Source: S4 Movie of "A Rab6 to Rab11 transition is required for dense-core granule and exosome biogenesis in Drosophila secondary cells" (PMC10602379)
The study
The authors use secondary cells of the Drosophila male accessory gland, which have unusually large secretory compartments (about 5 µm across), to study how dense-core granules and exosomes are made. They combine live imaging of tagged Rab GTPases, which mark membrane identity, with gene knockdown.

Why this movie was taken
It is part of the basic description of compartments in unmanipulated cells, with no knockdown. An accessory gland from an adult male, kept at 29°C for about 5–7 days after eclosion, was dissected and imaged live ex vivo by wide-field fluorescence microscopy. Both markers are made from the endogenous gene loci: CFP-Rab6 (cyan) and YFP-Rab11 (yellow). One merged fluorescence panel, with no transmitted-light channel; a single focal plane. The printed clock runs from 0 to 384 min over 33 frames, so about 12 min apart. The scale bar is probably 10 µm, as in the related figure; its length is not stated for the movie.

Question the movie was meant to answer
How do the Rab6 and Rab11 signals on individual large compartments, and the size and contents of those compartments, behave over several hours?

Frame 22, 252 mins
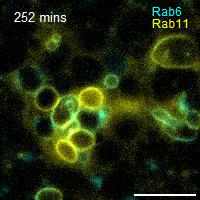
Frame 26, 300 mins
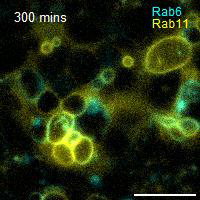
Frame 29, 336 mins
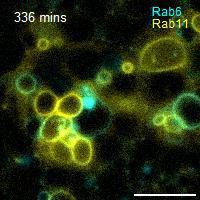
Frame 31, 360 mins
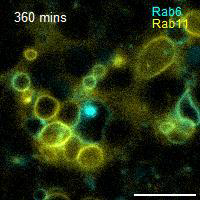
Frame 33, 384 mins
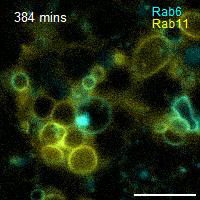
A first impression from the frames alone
A diffuse Rab6 crescent is replaced within one 12-min step by one very bright compact Rab6 mass with a trailing stalk. Seen: Rab6 lies as a diffuse crescent over the dark lumen through 324 min. At 336 min it is a compact body, brighter than any other Rab6 structure, with a fainter tail running outward toward a small Rab6/Rab11 ring. By 348 min the tail is gone and the body lies within the compartment outline. Inference: Rab6 membrane could be delivered from outside, through fusion, engulfment or inward collapse of a membrane patch, or a loose vesicle cluster could condense. The notes record the mass and its later movement, but not the abruptness or the outward tail. Drift of an existing mass into focus is the main alternative, although the compartment rim does not sharpen as suddenly.

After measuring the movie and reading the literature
Bright Rab6 clump appears abruptly beside secretory compartment
In one living fly gland cell, a patchy Rab6 signal at the edge of one large secretory compartment became, within one 12-minute step, a bright 2-micrometre clump that lasted to the end, but with a single focal plane it is untested whether it formed, arrived or came into view.

First, what could not be tested: with one focal plane, no transmitted light and 12 min between frames, this movie cannot show whether the Rab6 body formed in place, entered from outside or rotated into view, or on which side of the membrane it lay at first.

What is seen is one event, in one compartment of one cell. Between 324 and 336 min the cyan signal beside the Rab11 ring roughly doubles in peak and in local integrated light, and a compact body about 2 um across is then present in all five remaining frames. There is no whole-field refocus or jump. A fainter lobe points outward in the onset frame and is gone in the next.

Several measurements limit the first reader's account. Smaller, dimmer compact patches were already at the site in 3 of the 9 preceding frames. The body sits on the edge, then looks internal, then overlaps the rim at 384 min, and a lobe returns at 372 min. The cell-wide Rab6 sum rises in the onset frame but returns to its earlier level one frame later, so lasting addition of Rab6 is not shown. The compartment's rim brightens slowly over 300-348 min, as a gradual focal shift would give, though it hardly changes in the onset step. On the other side, blurring the later mass does not reproduce the small patch at 312 min, so defocus alone does not explain everything.

My preferred reading, inferred, is a dense Rab6 accumulation on or just inside the membrane that entered the plane, grew, or both. S3 shows how such a mass can be bright at 28 min and absent at 42 min. Compact masses occur in 2 of 3 other movies, S1 and S3; in S1, with DIC, one is enclosed by Rab6 membrane. I saw none in S2. None of the three shows an onset with an outward tail. Uptake through a neck therefore rests on a single frame.

The paper already describes transient dense Rab6 accumulations on the inside of the membrane when Rab11 recruitment begins, and prints this mass unmarked in S4 Fig panel C. Only the abrupt onset and lobe are left, and related work in these cells describes rapid, mobile assembly of cores. This is a further case of a reported class, undersampled in time. Z-stacks every 30-60 s with DIC would decide it.

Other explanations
1. Delivery from outside by fusion, engulfment or inward collapse, about 0.2. For: local signal gain, outward lobe in one frame, later inward appearance. Against: n = 1 event, 0 of 3 other movies, no resolved rim beyond the mass at onset, lobe again in frame 32, mass on the rim in frame 33, cell-wide gain not kept. The paper finds that compartments marked solely by Rab6 do not appear to fuse homotypically; heterotypic fusion is not excluded.
2. A separate Rab6 object above or below, never inside, about 0.15. For: membrane side unresolved; at the right edge of this movie a bright patch (peaks 181-202, frames 25-27) gives way to a large Rab6 ring by frames 28-29. Against: the mass stays with this compartment in 5 of 5 frames.
3. In-plane condensation alone, about 0.06. Against: r=16 px integral up 1.9-fold in one step. For: integrals in one plane are not conserved quantities here, and wider sums fluctuate.
4. Display, splice or global-focus artefact, about 0.04. Against: registration, sharpness and two of three reference regions steady. For: the third region and the cell-wide sum also rise in frame 29, possibly through spill-over from the mass.

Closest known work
Nearest: PMC10602379 (source; opened, passages and figures). Same cells and markers, and reports transient dense Rab6 accumulations inside the membrane; what is left as new is only the one-step onset and the one-frame outward lobe of one mass. PMC12361456 (opened, passages): MFAS clouds touching the membrane assemble into mobile mini-cores, or a single core within minutes; follows protein cargo, not Rab6. PMC7429491 (opened, passages): ILVs in Rab11 compartments of these cells; no Rab6 onset in passages read. PMC8602309 (opened, passages): GAPDH-dependent ILV clustering, Btl-GFP marker. PMC13644665 (opened, passages): review; Rab6 compartments fuse with Rab11 endosomes and Rab6 is loaded on exosomes. PMC6492190 (opened, passages): Rab map of these cells; no such dynamics in passages read.

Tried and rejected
Global refocus and drift: not supported. Defocus of the same later body: too broad for frames 21, 22 and 27, but roughly compatible with frames 25-26 on peak and area, so rejected only as a complete account. In-plane condensation alone: disfavoured by the local integral, not excluded given fluctuating wider sums. Rim search failed in frames 31-32, where the automatic centre left the lumen; not used, and frame 33 not relied on. S1 intensity measurement printed no values, so S1 is judged by eye. Before frame 23, a check often picked neighbouring structures; checks use hand-placed seeds. Searches found no report of a Rab6 body entering a compartment; open-access titles and abstracts only.

